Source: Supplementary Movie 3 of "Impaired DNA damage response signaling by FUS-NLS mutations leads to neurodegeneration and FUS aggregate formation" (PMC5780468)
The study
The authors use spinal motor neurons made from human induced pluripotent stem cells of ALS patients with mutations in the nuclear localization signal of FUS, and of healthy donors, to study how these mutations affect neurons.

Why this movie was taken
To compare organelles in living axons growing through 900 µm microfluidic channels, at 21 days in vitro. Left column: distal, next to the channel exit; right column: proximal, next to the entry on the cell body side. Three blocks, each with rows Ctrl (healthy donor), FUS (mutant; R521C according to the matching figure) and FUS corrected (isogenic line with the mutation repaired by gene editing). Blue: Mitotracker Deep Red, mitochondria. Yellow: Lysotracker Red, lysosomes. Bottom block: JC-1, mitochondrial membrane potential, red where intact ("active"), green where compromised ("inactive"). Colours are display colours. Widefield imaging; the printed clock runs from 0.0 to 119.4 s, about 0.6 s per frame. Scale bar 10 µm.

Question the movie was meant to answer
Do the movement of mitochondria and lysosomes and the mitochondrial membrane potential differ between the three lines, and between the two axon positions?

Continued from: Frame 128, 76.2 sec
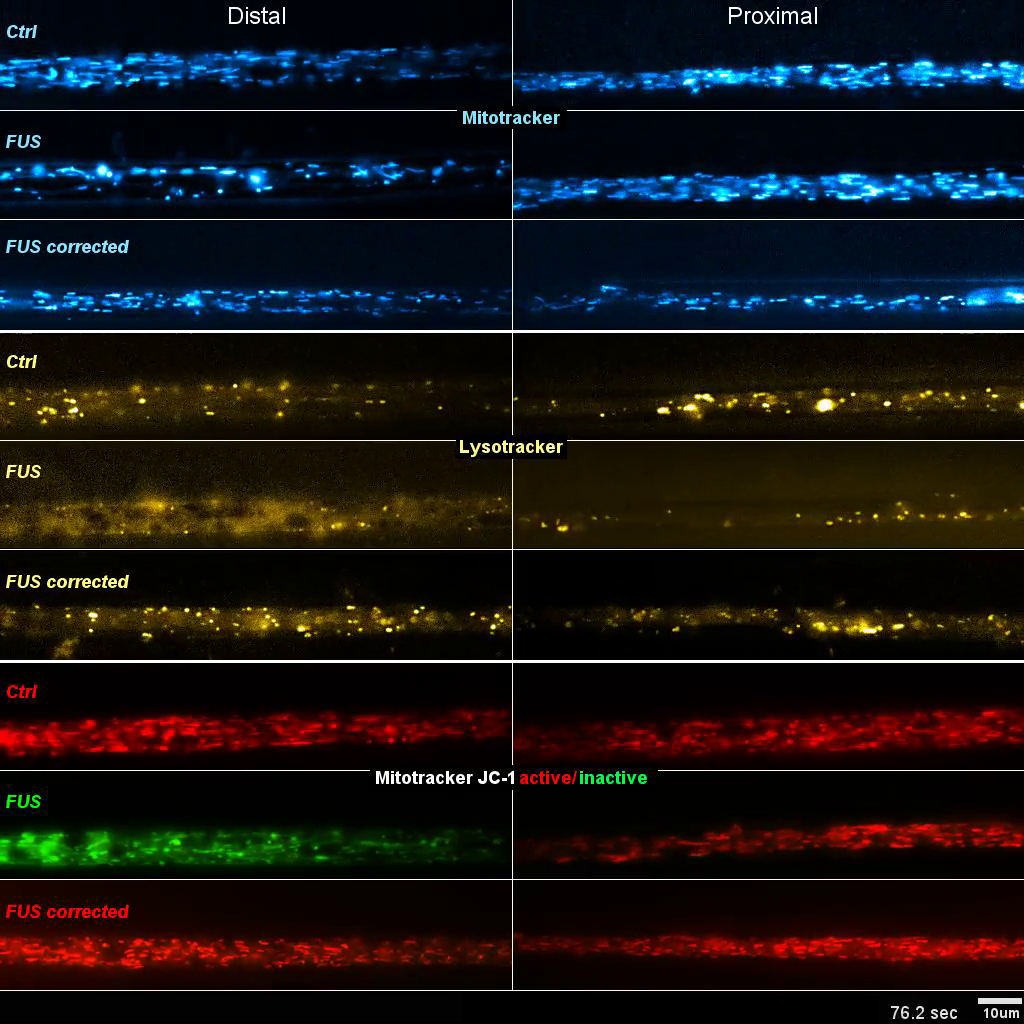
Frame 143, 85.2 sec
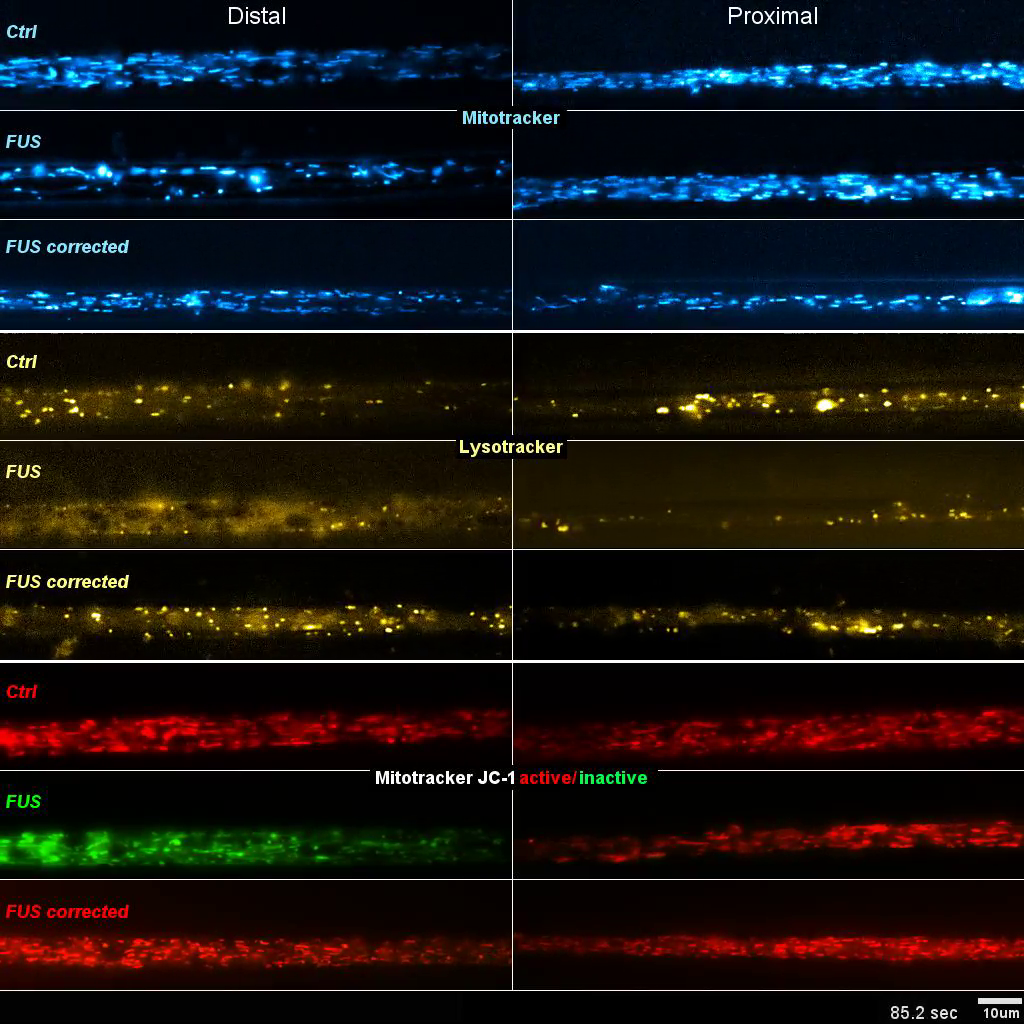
Lysosome traffic in proximal mutant axons continues in both directions. The vesicle that left the chain runs another 4-5 µm into the sparse stretch at about 0.7 µm/s and stops at about 82 s. The vesicle coming from the far group covers about 6 µm toward it, slowing midway and then moving on. Stops and restarts like these fit microtubule motors, and vesicles parked nearby argue against axonal drift. Mutant axons thus clearly retain working transport near the soma.

In distal control axons, the two vesicles that set off together run about 11 µm at 1.2 µm/s. Some corrected vesicles rearrange, while the large corrected spot shifts less than 1 µm. Distal mutant axons show no comparable run: most puncta and the swollen mitochondria hold position, whereas a mitochondrion in proximal mutant axons covers almost 12 µm. JC-1 states do not change, so the contrast between the mutant's two ends persists.

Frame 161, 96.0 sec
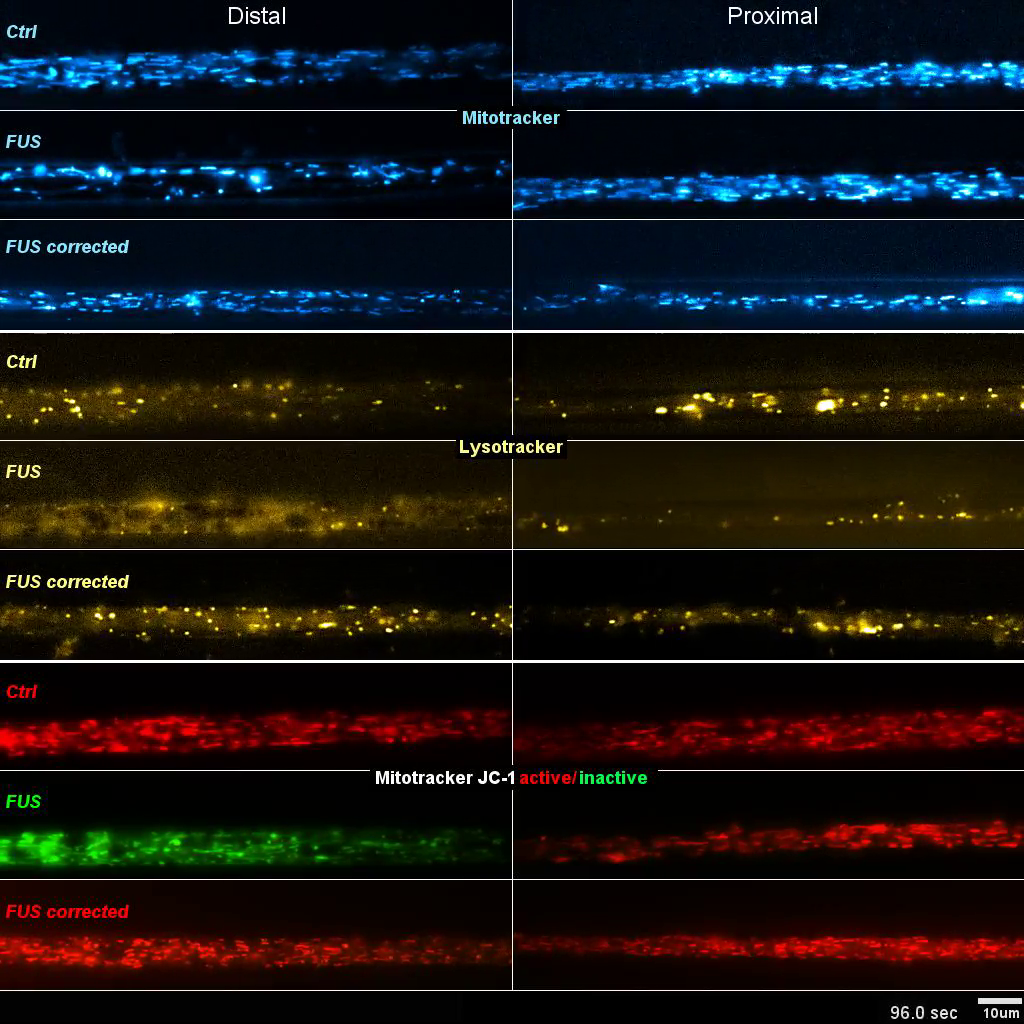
The vesicle that ran into the sparse stretch of proximal mutant axons is parked where its run ended, as is an older neighbour. Run followed by pause is ordinary organelle behaviour in other axons, so parking alone is not evidence of failed motors. The vesicle moving the opposite way keeps going, about 6-7 µm at 0.6 µm/s, toward another parked one, while the chain rearranges modestly.

In distal corrected axons, the large acidic spot separates: from about 88 s one vesicle draws away along the bundle, leaving another behind, until they lie about 3 µm apart. The track starts at the spot, so earlier docking or overlap fits better than the fusion I considered.

Distal control lysosomes redistribute again: the pair pauses beside a parked vesicle at about 88 s, then vesicles form a loose group further along, while the stretch near one end of the view loses some. Distal mutant axons still show no comparable exchange, and their swollen mitochondria stay put, while a mitochondrion in the mutant's proximal axons runs about 15 µm. JC-1 states remain unchanged, so the mutant's distal low potential persists while its proximal mitochondria stay polarized.

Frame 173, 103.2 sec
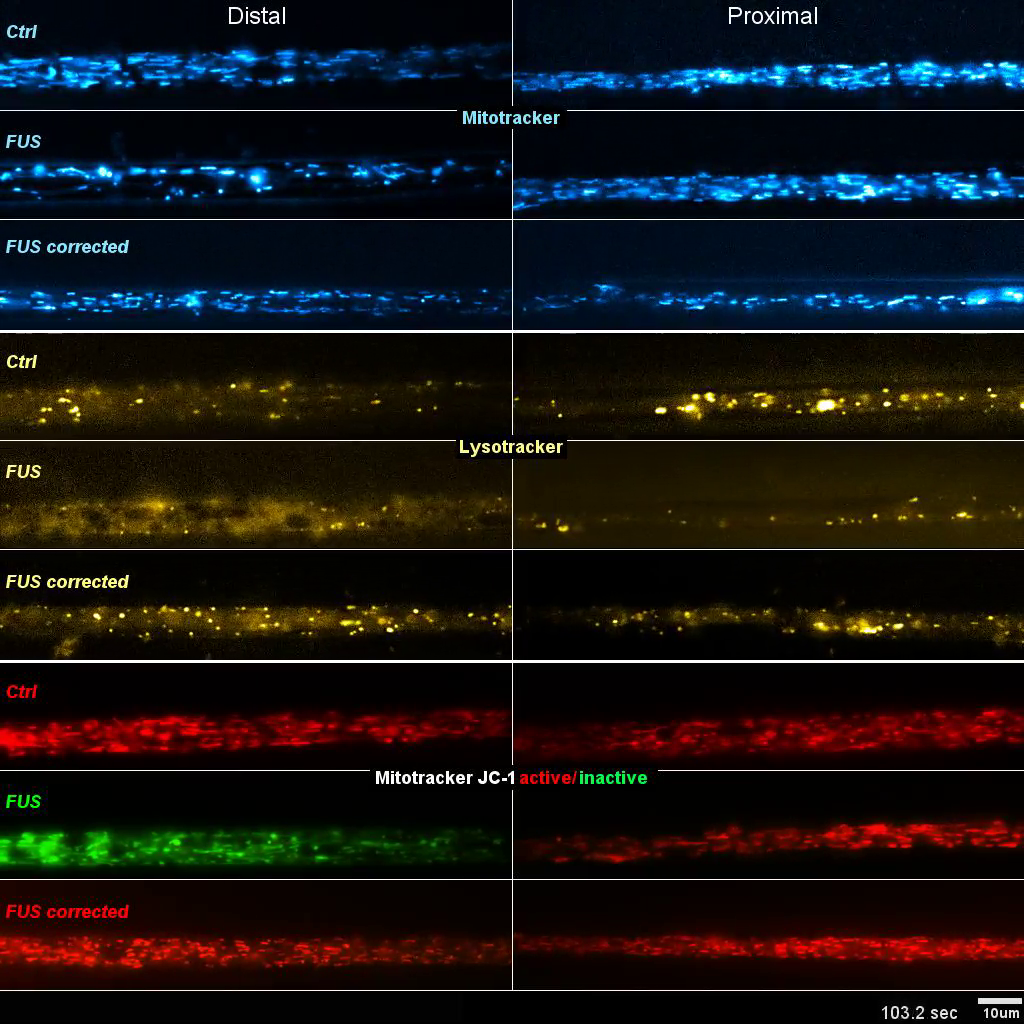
Proximal mutant axons show two vesicles travelling in the direction opposite to the one that left the chain. An acidic vesicle within the chain advances steadily by about 3 µm, away from the sparse stretch, at roughly 0.4-0.5 µm/s. In the sparse stretch, the small vesicle from the far group passes a parked one and covers about 5-6 µm toward the chain. Since parked vesicles beside both hold still, motor runs are likelier than drift of the bundle, and the case for both kinesin and dynein working near the mutant soma stands.

In distal corrected axons, the two vesicles from the large spot now lie nearly 6 µm apart: one moved off while the other stayed, strengthening the case against fusion. In distal control axons the loose vesicle group runs on and breaks up.

Distal mutant puncta and swollen mitochondria largely hold position, while mitochondria still run in distal control and corrected axons. JC-1 states are unchanged, so the mutant's transport contrast still follows distance from the soma.

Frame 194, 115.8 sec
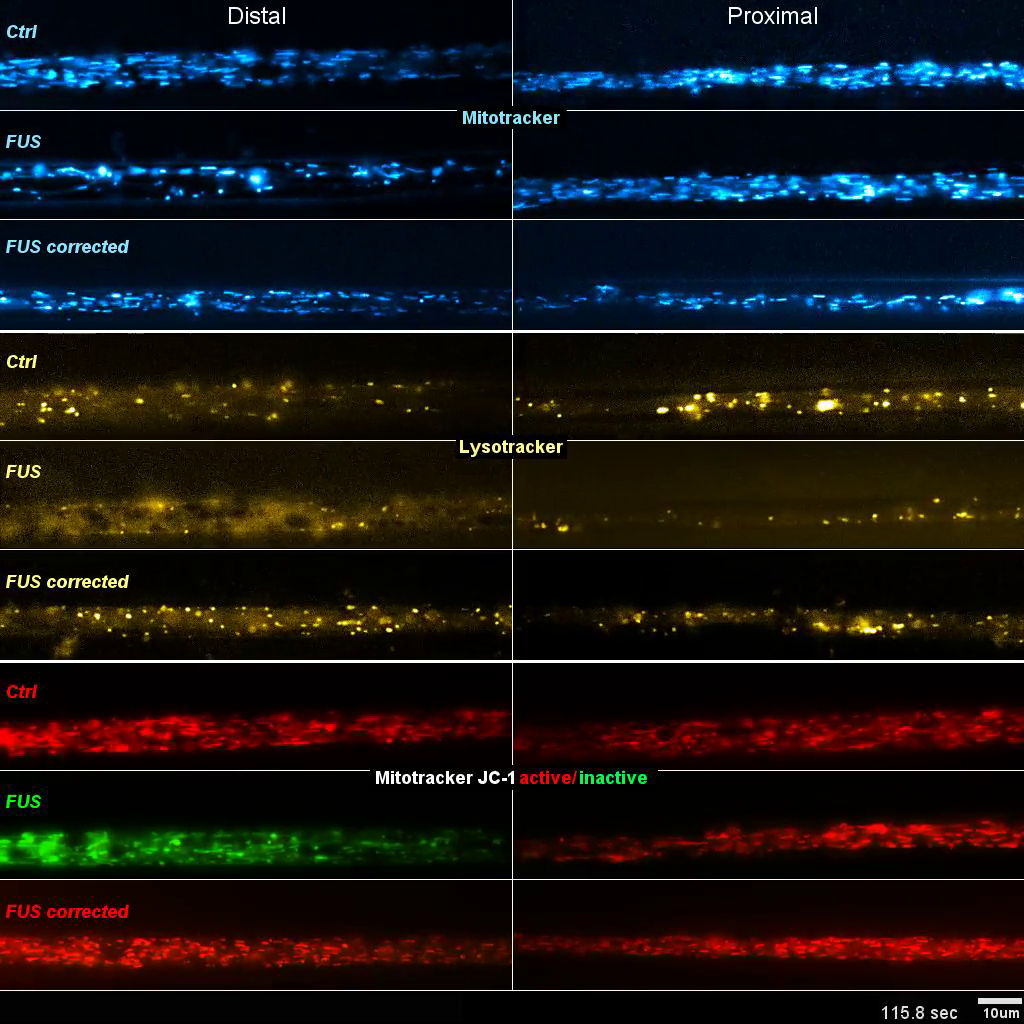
The acidic vesicle advancing within the chain in proximal mutant axons keeps going, about another 5 µm away from the sparse stretch. A bright vesicle group further along stays parked, so bundle drift is unlikely. Having kept its direction at roughly 0.4 µm/s through both intervals, it is probably on a sustained but slow or often-interrupted motor run. The small vesicle crossing the sparse stretch also continues the same way, about 4 µm with pauses, having come about 31 µm since it emerged.

In distal control axons, vesicles regroup into a loose row along one bundle edge, and a mitochondrial rod runs about 17 µm. In corrected axons, the separated pair is now about 7 µm apart, and the vesicle that moved off has stopped.

Distal mutant swollen mitochondria and most puncta still stay put, and JC-1 states are unchanged. Over nearly two minutes, low potential and poor traffic have coexisted at the mutant's distal end, but the movie cannot show which came first.

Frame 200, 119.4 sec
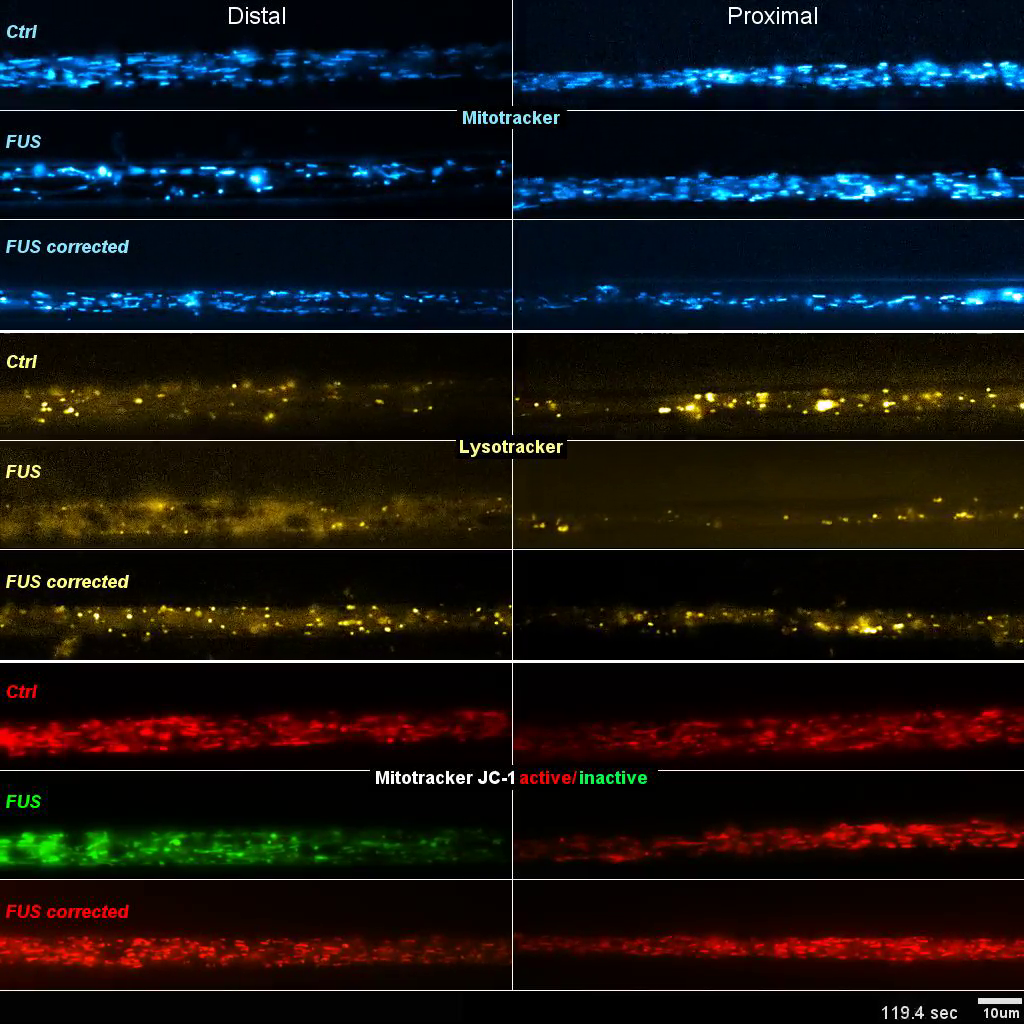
Even these last 3.6 seconds contain a clear reversal in proximal mutant axons. The vesicle that had left the chain, then parked in the sparse stretch, runs about 3.5 µm back toward the chain at about 1 µm/s. A single vesicle has thus moved both ways, so opposing motors probably act on the same cargo. The small vesicle crossing the stretch gains a further 1.5-2 µm, while the one that advanced within the chain holds its place. At its earlier 0.4 µm/s it should have gone over 1 µm, which favours an often-interrupted run over the sustained slow one I also considered. Distal control and corrected vesicles make mostly local shifts.

Distal mutant swollen mitochondria and most puncta remain in place, and JC-1 states are unchanged. Across the movie, absent long runs of lysosomes and mitochondria coincide with low mitochondrial potential at the mutant's distal end. Its proximal axons and the corrected line move both organelles and keep polarized mitochondria. This supports a distal, FUS-mutation-dependent defect in these bundles.

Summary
Motor axons depend on microtubule motors to exchange organelles with distant somata, and on polarized mitochondria for local ATP. Distal control and corrected axons moved both cargoes throughout. Control vesicles travelled in a convoy at about 1.5 µm/s (33.6-56.4 s), and one ran the other way at 2.6 µm/s (10-28 s); a corrected vesicle joined another at about 37 s, and one left the pair from about 88 s. Most mitochondria were docked, but single ones ran far in both directions: over 100 µm in distal control axons (6-100 s, 1.2 µm/s) and 65 µm in distal corrected axons (54-105 s). Distal mutant axons showed neither: puncta, rods and swollen mitochondria shifted by at most a few micrometres in 119.4 s. Proximal mutant axons transported both cargoes: a mitochondrion crossed about 110 µm (10-100 s), a vesicle 39 µm (0-46 s), and another left the chain (70-82 s) and ran back (115.8-119.4 s). JC-1 stayed in its low-potential form only in distal mutant axons.

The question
Yes for these bundles. Distal mutant axons differ from both other lines: long runs of mitochondria and lysosomes are absent, and mitochondria are displayed as low-potential. The mutant's proximal axons retain runs of both organelles and high potential, so the defect is distal, and its absence in corrected axons supports dependence on the FUS mutation. Limits remain. One bundle per condition is shown, without statistics; one JC-1 form dominates each panel, so potential cannot be graded; crowding hides short movements; and with no soma-facing end marked, kinesin and dynein runs cannot be assigned. The movie alone does not show which distal defect came first.

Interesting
The distal arrest may be caused from the soma side. In another movie of this study, control axons given etoposide or arsenite proximally show distal low-potential JC-1 and no long mitochondrial runs, while distal addition leaves runs and potential intact. A further movie shows mutant mitochondria running at the distal exit at 9 days but not at 21. A direct block of kinesin by FUS is not favoured: mutant FUS did not slow kinesin-1 in vitro (PMC7957795). Confidence is moderate. Imaging transport and potential daily in the same axons would order the two defects.

Stillness and low potential are separable. In the corrected JC-1 bundles few mitochondria run, yet they stay in the high-potential form, so docking alone does not imply depolarization. Many distal mutant JC-1 mitochondria are slender rods, so low potential does not require swelling either. Confidence is moderate. Calibrated TMRM with FCCP, with tracking in the same axons, would test this.

Distal mutant axons hold Lysotracker haze with rounded dark voids in all frames, and proximal mutant axons carry about half as many distinct acidic vesicles as control. Acidic vesicles may acidify poorly or leak, and reduced return from distal axons could deplete the proximal pool; bundle size, focus and display scaling are alternatives. Confidence is low. LAMP1 counts per axon and ratiometric pH imaging would test it.

